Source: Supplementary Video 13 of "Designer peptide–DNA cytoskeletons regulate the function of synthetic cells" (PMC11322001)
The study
The authors build artificial cytoskeletons from self-assembling Fmoc-FF peptide filaments, with or without DNA crosslinkers, enclose them in cell-sized water-in-oil droplets, and test how the crosslinker affects filament organisation and droplet behaviour. There are no living cells.

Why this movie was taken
It shows the peptide-only case (FF, no DNA crosslinker), for comparison with crosslinked droplets. Pre-assembled FF filaments were put in droplets, which were then coated with lipid and heated to 50 °C on a confocal microscope stage. Green should be the lipid (Atto488-DOPE) and red the peptide (Nile red); overlap looks yellow. z-stacks were taken about every 10 min. The caption gives 160 min; the printed clock appears to be hours:minutes. Title cards separate parts. The caption mentions insets of regions of interest; whether the top and left strips in the last frame are insets or side views is not stated. Scale bar in the last frame 20 µm.

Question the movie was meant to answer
What, if anything, happens to the droplet outline and to the peptide filaments while the droplets are kept at 50 °C, and is it the same in every droplet shown?

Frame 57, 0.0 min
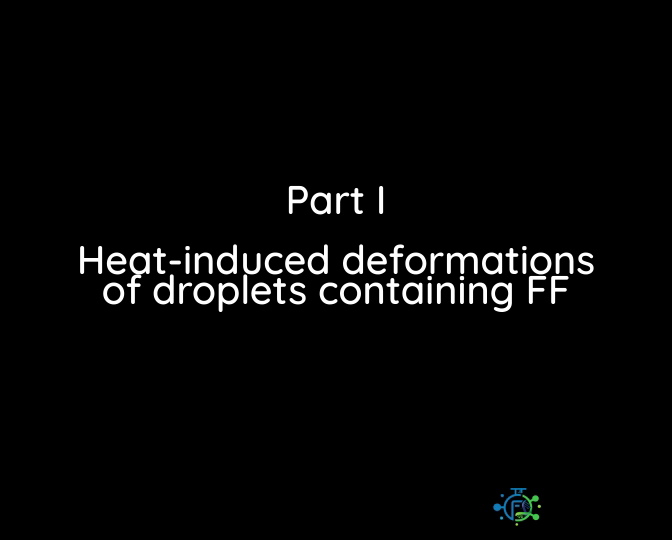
Each droplet is a minimal synthetic cell: a pocket of water in oil, bounded by a lipid layer and filled with filaments of Fmoc-FF, a short aromatic dipeptide. In other work, Fmoc-FF assembles through stacking of its fluorenyl and phenyl rings plus hydrogen bonding between the peptide backbones, so no energy source or motor drives these filaments. Interfacial tension normally pulls such a droplet into a sphere. Stiff filaments can oppose it only if they are long enough, or bundled enough, to push on the boundary. Atto488-DOPE reports the lipid boundary, and Nile red, which brightens in hydrophobic surroundings, reports the peptide but could also partition into lipid or oil.

Holding the droplets at 50 °C tests whether filaments without DNA crosslinkers rearrange, and whether the boundary gives way. Heat could loosen the stacking and let the peptide dissolve or reassemble into longer bundles. It could also change lipid packing and interfacial tension, or drive water loss, so a change in outline would not by itself prove that filaments are pushing.

The system's starting state is not yet visible, because this frame is a title card. Its wording, "heat-induced deformations", is the authors' conclusion; droplet shape and filament arrangement remain to be seen.

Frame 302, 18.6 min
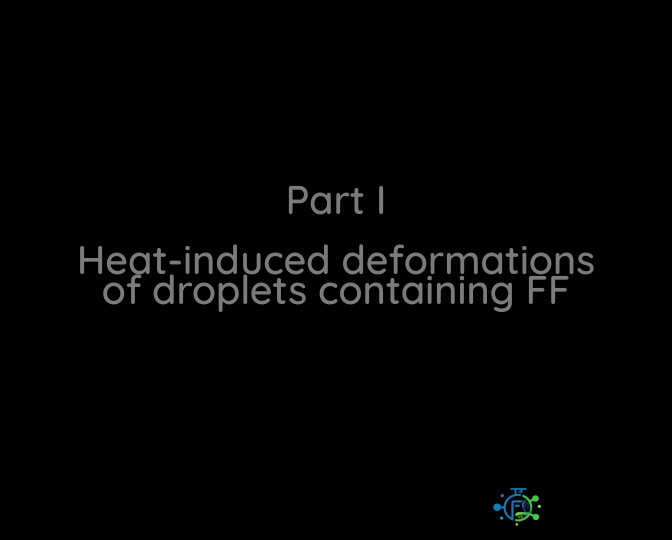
The droplets and their FF filaments are still out of view, so nothing can be said yet about how they respond to heat: the only change is the title card fading. The 18.6 min label comes from the frame number and falls within the title sequence, so it should not be read as 18.6 minutes of heating. The printed clock, once it appears, will give the real time at 50 °C.

The first view of the droplets will matter most as a baseline. If the lipid boundary is round and the peptide is spread through the interior at the start, a later bulge lined up with a peptide bundle would favour filaments pushing on the boundary. Bulging or shrinkage without peptide beneath it would point instead to altered interfacial tension or water loss.

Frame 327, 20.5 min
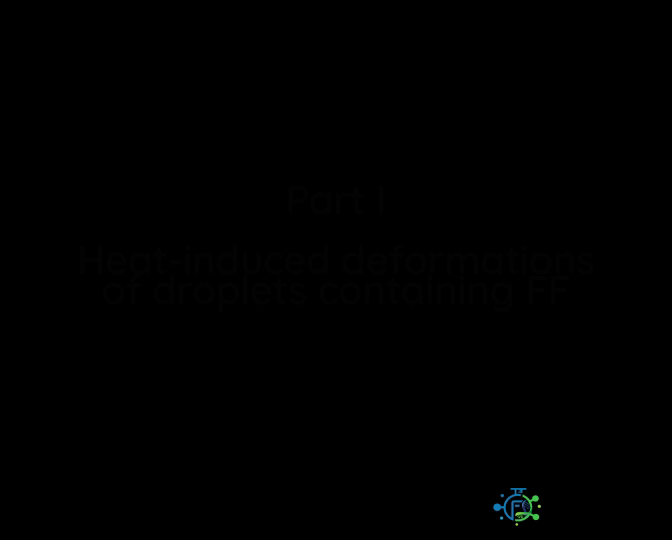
The droplets and their FF filaments have still not appeared, so this interval says nothing about their response to 50 °C. The title card has faded almost to black, and even with the frame brightened there is no Atto488-DOPE boundary or Nile red peptide signal behind it. The darkness belongs to the title sequence and should not be read as peptide dissolving or lipid being lost.

The open questions therefore stand: whether the filaments begin dispersed or already bundled, and whether the lipid boundary begins round. Because the filaments were assembled before encapsulation, bundles in the first droplet view would not by themselves show that heat made them; only a change from that view, timed by the printed clock, could be linked to the time spent at 50 °C.

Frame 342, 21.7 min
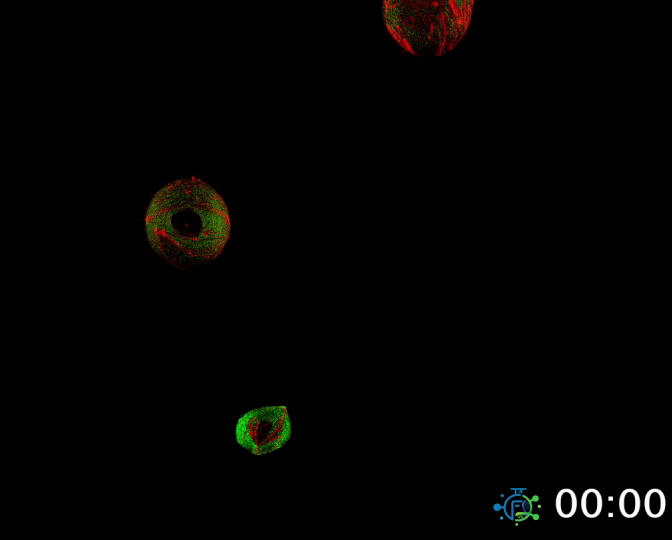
The FF peptide is already bundled when the printed clock starts at 00:00, and the droplets already differ in how well they contain it. In the mid-sized droplet, long Nile red-stained bundles cross the droplet or curve along a nearly round boundary, so interfacial tension is holding the shape there. The droplet cut off by the field edge carries dense bundles along a smoothly curved outline. The smallest droplet is angular: one bundle runs into a sharp corner, and its other end meets further bundles at a small bump on the boundary. That alignment suggests stiff bundles, too long for this droplet, are propping its boundary outward.

The smallest droplet also has the strongest Atto488-DOPE signal, so more lipid, and perhaps lower tension, could make it easier to deform. The dark centres may reflect the optical planes shown rather than empty cavities. This corner is part of the baseline, so heat can be credited only with later change, unless warming began before the clock.

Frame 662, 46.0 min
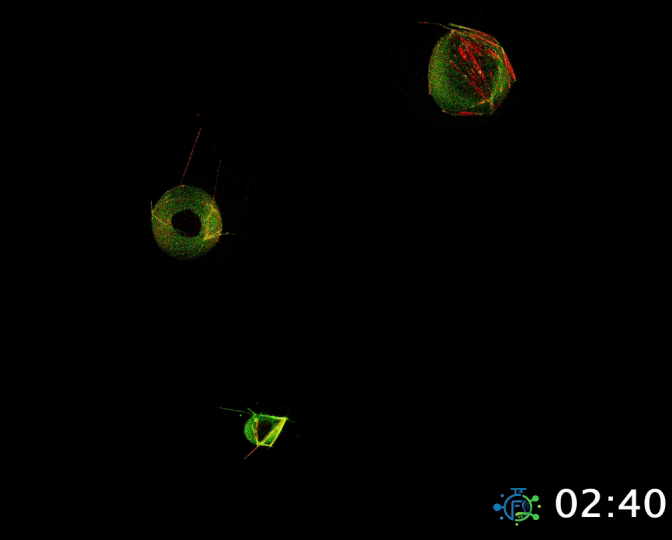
The FF bundles outlast the boundary's ability to keep them curled: over 160 min on the clock, all three droplets come to project bundles, but at different times and in different ways. The smallest goes first: its corner sharpens over the first hour, threads emerge by 01:20, a straight spike of about 10 µm by 01:30, and bundle-lined edges follow. The largest yields earlier than its thin projection at 02:10 suggests: by 00:40 its boundary already bulges by about a tenth of its radius at the end of a bundle, and it becomes steadily more angular. The mid-sized body stays nearly round, yet spikes stand out by 02:00, reach almost 30 µm by 02:10 and later approach its diameter. Between 02:30 and 02:40 its spikes probably swing.

All three shrink, from about 31 to 22, 49 to 42 and 55 to 52 µm across, as expected if water leaves across the surface. Shrinkage probably overcrowds stiff bundles, which straighten and push outward, so water loss and pushing may be one process. Longer bundles made by heat, or lower tension, could contribute. Lipid signal along threads on the smallest suggests a sheath; the longest spike on the mid-sized droplet ends up mainly Nile red, so piercing is possible. DNA crosslinks are not needed for this.

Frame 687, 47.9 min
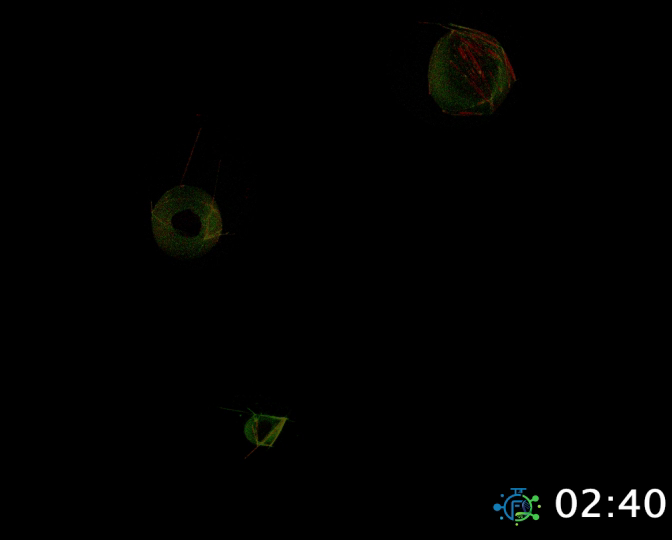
The droplets and their FF bundles do not change here: the clock stays at 02:40, every outline and spike keeps its position, and Atto488-DOPE and Nile red dim together in all three droplets. This is a video fade, not peptide dissolving or dye bleaching, so the movie cannot say whether these shapes are an endpoint.

The held view does sharpen one point. The mid-sized droplet's body is still nearly round between its spikes, and the smallest droplet keeps a curved cap on one side, opposite its straight, bundle-lined edges. Interfacial tension therefore still appears to round the boundary where no bundle props it, which argues against a general collapse of tension and favours local pushing by stiff bundles. A modest drop in tension or water loss could still have helped them.

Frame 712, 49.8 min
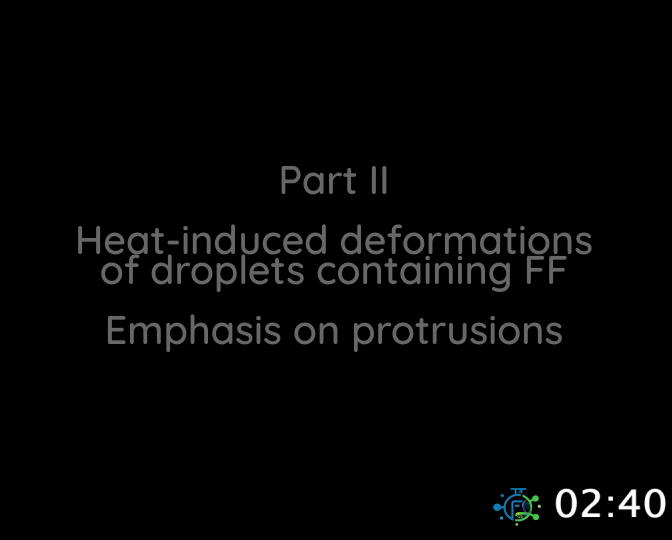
The droplets and their FF bundles show nothing new here: the three-droplet view finishes fading with its shapes unchanged, and a card for Part II replaces it. The clock still reading 02:40 is left over from the first part and adds no heating time.

The card says the next view emphasises protrusions, so those droplets were probably chosen for them and cannot tell us how common spikes are. They could settle how a spike is held out. If the interface wraps a bundle, tension pulls back along it, and the bundle must be stiff enough not to buckle. Atto488-DOPE along the whole spike, or bundles that bend as they push, would support this. Nile red without lipid would favour piercing, although a thin lipid coat could be too faint to detect. Whether spikes lengthen gradually or appear suddenly would help separate slow growth or shrinkage from abrupt release of a bent bundle.

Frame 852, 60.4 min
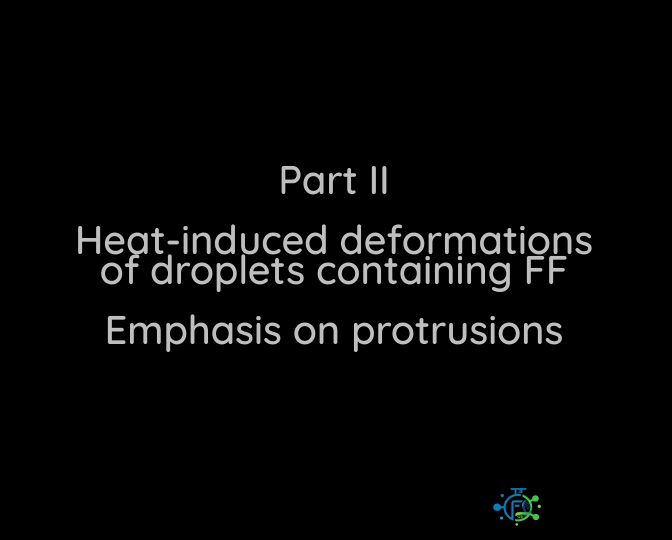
The droplets and their FF bundles stay out of view, so this interval adds nothing about their response to 50 °C. Only the Part II card is shown, brightening and then starting to fade, and the leftover 02:40 has gone. Part II therefore needs its own clock reading before its shapes can be tied to heating time.

My earlier test of gradual against sudden spike growth needs a limit: with stacks about 10 min apart, a spike that first appears fully formed could have sprung out in under a second as a bent bundle straightened, or grown over several minutes. Only a spike that lengthens across several successive stacks would clearly favour a slow driver, such as continuing water loss or bundle growth. A droplet that shrinks steadily before its spike jumps out would fit both, with slow crowding loading the bundles until the boundary gives way.

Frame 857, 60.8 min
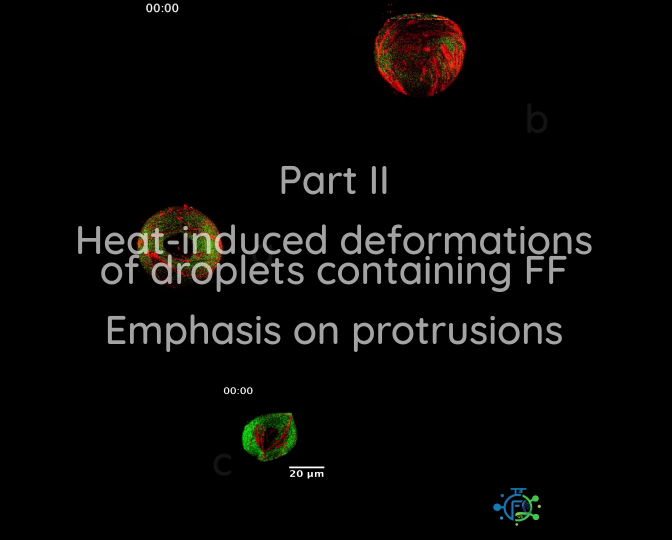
The FF bundles begin Part II held inside their boundaries: at 00:00 on both printed clocks, none of the three droplets carries a long spike. In the two larger droplets, Nile red-stained bundles mostly bend along a rounded surface, as expected if interfacial tension is still strong enough to curl them. Bent bundles like these would store elastic energy that could later drive a protrusion. The flat side of one may be the edge of the imaged volume rather than a true facet.

The smallest droplet, about 30 µm across and richest in Atto488-DOPE, is already angular, with straight bundles converging on a sharp corner and on a bump opposite. It closely matches the smallest droplet of Part I, so Part II may replay some of the same droplets; agreement between the parts may not be independent evidence. Long spikes appearing from here would be changes during the recorded heating, but that corner would not.

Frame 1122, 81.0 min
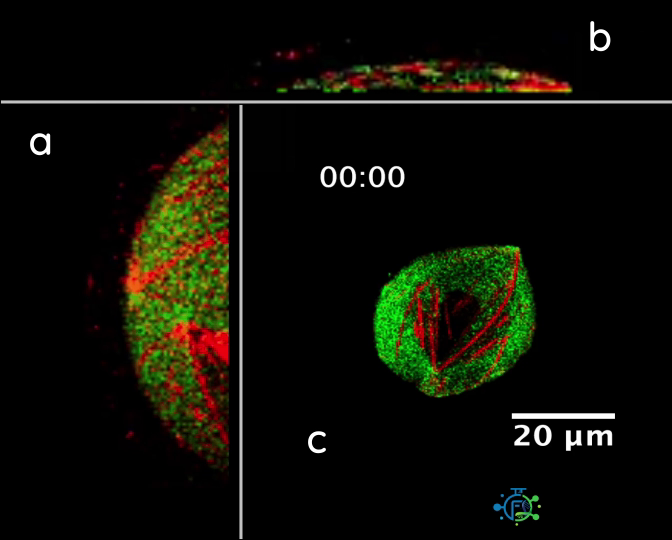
The droplets and their FF bundles have not moved: the clock stays at 00:00 while the view enlarges, so no heating response is shown. The strips grow out of droplets a and b, so they are enlarged insets rather than side views. Their straight edges are crop limits, and the flat side I noted earlier was probably part of this overlay, not a facet.

The closer view shows where bundles load the boundary. In droplet a, one bundle ends at a Nile red-rich spot on a still-smooth edge, and others fan from a dense peptide mass nearby. Interfacial tension still holds that contact in, making it a plausible site for a later spike. In droplet c, a slightly bowed bundle runs into the sharp corner, while others converge near the opposite bump, as if wedged across the droplet.

Faint Nile red specks already lie outside a and b. They may be stray peptide, dye or noise, so Nile red outside the lipid is not by itself proof of later piercing.

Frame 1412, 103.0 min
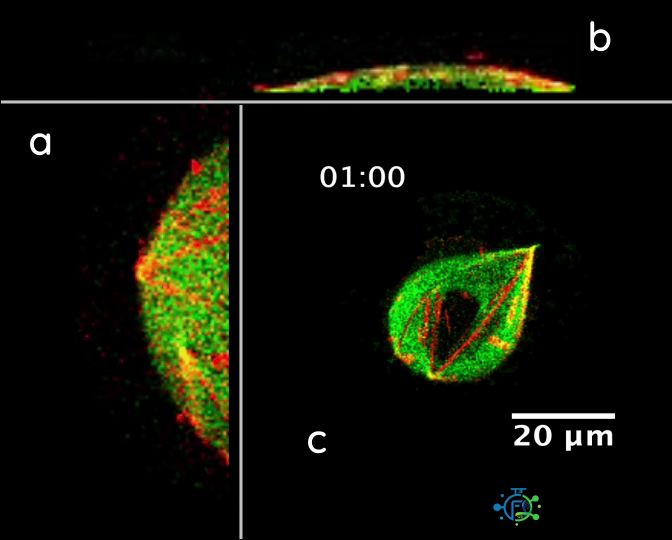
The bundles in droplet c are probably straightening as its boundary closes in on them. Over the first hour its projected area falls by about 17%, yet its corner moves outward and sharpens by degrees. The bowed bundle running into that corner becomes nearly straight, and its ends move apart from about 28 to 33 µm. Opposite, the boundary draws up to the point where bundles meet, leaving that end wedged at the edge. Straightening would account for much of the gain, with bundle growth or a change in tilt also possible. Such gradual change over successive stacks favours slow crowding, probably by water loss, over abrupt release. Atto488-DOPE reaches the tip alongside Nile red, so the interface seems stretched rather than pierced.

Droplet a responds more weakly here: its Nile red-rich contact becomes a blunt corner between flattening flanks while the neighbouring edge retreats, supporting it as a loaded site. The part of droplet b shown remains a smooth cap, with at most a thin peptide-rich edge at 01:00. Elsewhere on this droplet, in the whole-droplet view, a bundle already props a corner by 00:40, so yielding is local: one boundary can be rounded where bundles lie along it and angular where one ends against it.

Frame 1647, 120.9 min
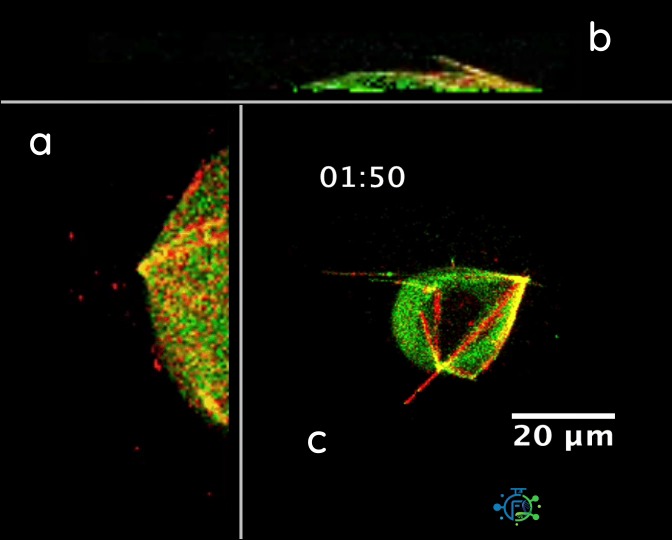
Droplet c's boundary gives way in steps, and its sharp corner yields before the spike is seen. Between 01:10 and 01:20 that corner falls back by about 4 µm and the long bundle's visible span drops from about 32 to 28 µm, while its wedged end still lies at the edge, so the bundle has probably slipped or tilted. By 01:30 a straight Nile red spike of about 10 µm stands out at the wedged end, in line with it, and the corner has moved only about 1 µm further. Tension drawing in the corner may therefore have driven the opposite end out, rather than relaxing after the escape. Spike and inside segment then total about 34 µm, close to the earlier 32–33 µm, which argues against bundle growth as the cause. The spike is as bright in Nile red as the bundle inside but carries under half its Atto488-DOPE; this suggests piercing, though lipid overlying the inside bundle could exaggerate the difference.

Short threads also emerge at 01:20, on the flank where a bundle had ended at a small corner. One reaches about 15 µm by 01:30, then swings into line with the flattening edge. It carries lipid, so sheathing and piercing may coexist.

Droplet a's loaded contact only sharpens into a point. On b's cap, a straight bundle carrying both dyes increasingly stands clear from 01:30 as the cap shrinks.

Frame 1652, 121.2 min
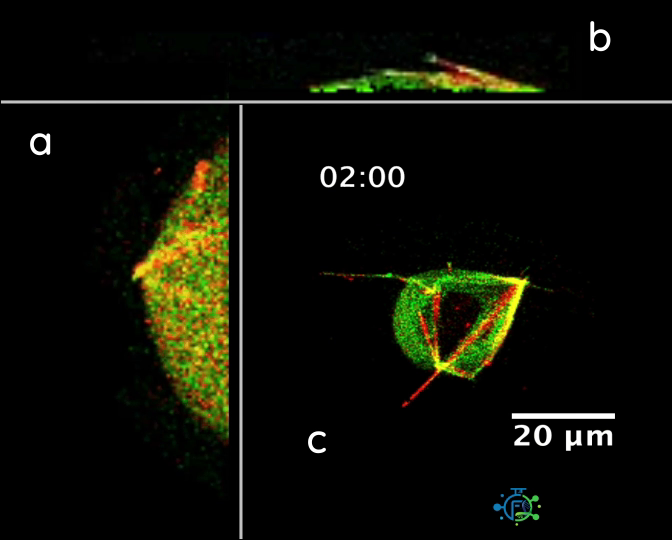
Droplet c keeps shrinking after its wedged bundle has broken out, but the bundle no longer responds. Between 01:50 and 02:00 the body loses about another 6% of its projected area, among the larger 10 min losses so far, while the escaped spike stays about 10 µm long and its inside segment about 23 µm. This fits release of stored load better than continuing bundle growth: with one end free, the bundle is no longer compressed between two sides of the closing boundary. On the opposite side, the two parallel threads now appear as one line bent where it joins the droplet. They may have been drawn together, but a small shift between optical planes could also explain it.

Droplets a and b still carry load. In a, the peptide-rich contact tapers into a slightly longer nub without breaking out. In b, the far edge of the cap retreats while the straight bundle stands further clear, consistent with the boundary withdrawing from it.

Most of the Nile red specks around a are gone, and faint Atto488-DOPE haze replaces them; this is probably noise or drifting material, not leakage.

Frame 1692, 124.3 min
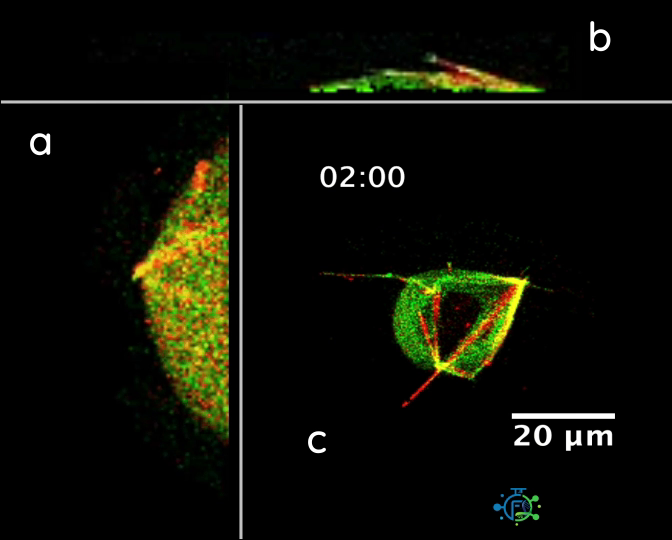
The droplets and their FF bundles do not change here: the clock stays at 02:00 and every outline, spike and patch of dye keeps its place, so this is one held stack with no added heating time. It cannot show whether c's body, still shrinking up to this stack, is about to stop, nor whether the unchanged length of its escaped spike is lasting: that rests on few 10 min steps.

The held view does show that c's boundary is breached or stretched at more than one site. Besides the Nile red-rich escaped spike, a faint thread continues beyond the sharp corner, and a tiny stub stands on the flattened edge. The thread lies roughly in line with that edge and the lipid-bearing spike at its other end, so one long bundle may emerge at both ends, though separate bundles meeting along the edge would look similar.

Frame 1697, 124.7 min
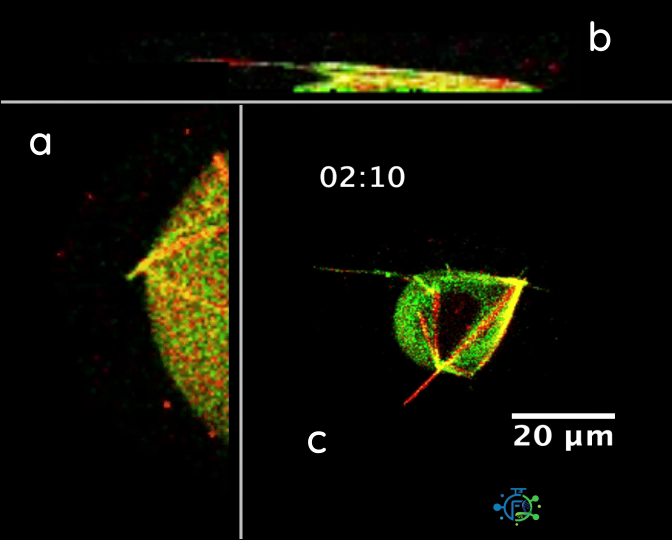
Droplet b probably releases stored load between 02:00 and 02:10, through two bundles. The tilted bundle that stood clear of its cap now seems to lie along the flattened cap and end just past its far side in a lipid-rich tip. From beneath that tip a second, thinner bundle runs outward by about half the cap's width, starting close to where a small lipid-bearing nub stood at 02:00. Growth that fast seems unlikely; a bundle partly curled, or outside the imaged planes, probably swung and straightened once the shrinking boundary could no longer hold it. Atto488-DOPE accompanies the spike near its base while its outer part shows mainly Nile red, suggesting a partial sheath or a piercing tip.

Droplet a's loaded contact becomes a short spike carrying both dyes, fed by a bundle inside, as the flank beside it pulls back. Droplet c's body shrinks by about another 3% in projected area while its escaped spike keeps its length, as expected if that bundle is now free of the closing boundary. Its lipid-bearing thread swings slightly, and Atto488-DOPE is now clearly brighter along the long bundle inside than beside it, so the interface is probably being drawn onto that bundle.

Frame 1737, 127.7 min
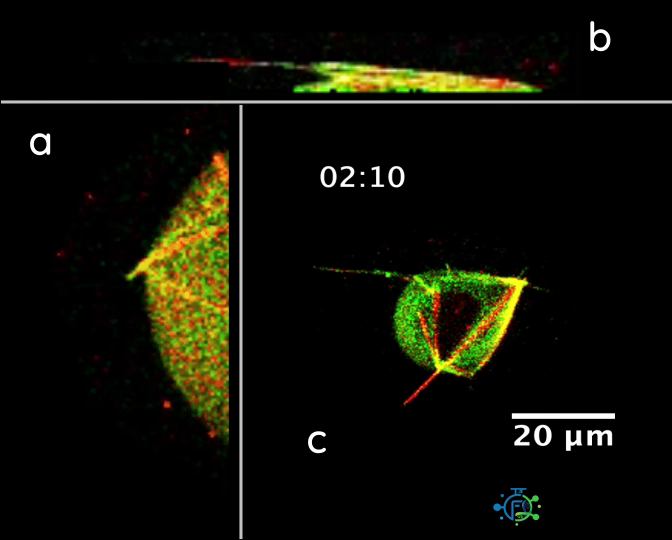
The droplets and their FF bundles do not change here: the clock stays at 02:10 and every spike and outline keeps its place, so this is one held stack. It cannot show whether b's long spike or a's short one is stable.

The held view does clarify how a's spike is loaded. The bundle feeding it is gently bowed inside the droplet, steeper near the spike than farther in, and a bowed bundle probably still stores bending energy. Atto488-DOPE accompanies Nile red out to the tip, as expected if a lipid-coated interface still wraps the bundle and tension pulls back along it. Droplet c's escaped spike is straight and mostly Nile red, consistent with a bundle that has broken through and relaxed. The two may be stages of one process, sheathed and then pierced, but bundle thickness or local lipid supply could also explain the difference.

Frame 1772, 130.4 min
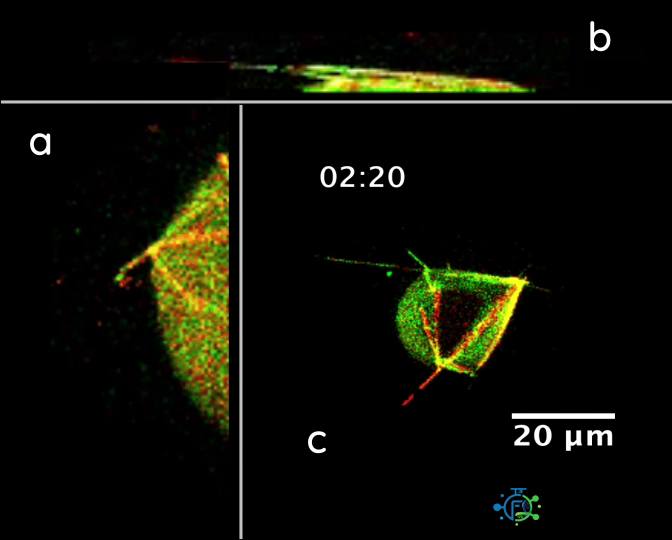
Droplet a's boundary is sliding back along its loaded bundle, leaving the spike about twice as long. Much of the gain comes from the base retreating, while the tip moves out less, so withdrawal and pushing probably act together. Several bundles now converge on that base, which would concentrate their load there. Nile red follows the shaft and Atto488-DOPE gathers as a bead near the tip, perhaps a lipid coat beginning to break up.

Droplet c goes on shrinking, by about 4% in projected area, and loads bundles that are still held. A new spike of about 5 µm, rich in Atto488-DOPE, stands out beside the long thread, close to a lipid-bearing line that lay nearly along the edge before; a sheathed bundle may have swung outward. The thread also swings, clearing a lipid bead it had seemed to carry. That bead has kept the same place since 00:10, before any thread existed, so it is a separate deposit rather than lipid shed by the thread. The escaped spike keeps its length but shows a gap.

Droplet b's cap shrinks slightly and its spike reaches farther, in stepped pieces. These breaks could be fractures, or movement between optical planes.

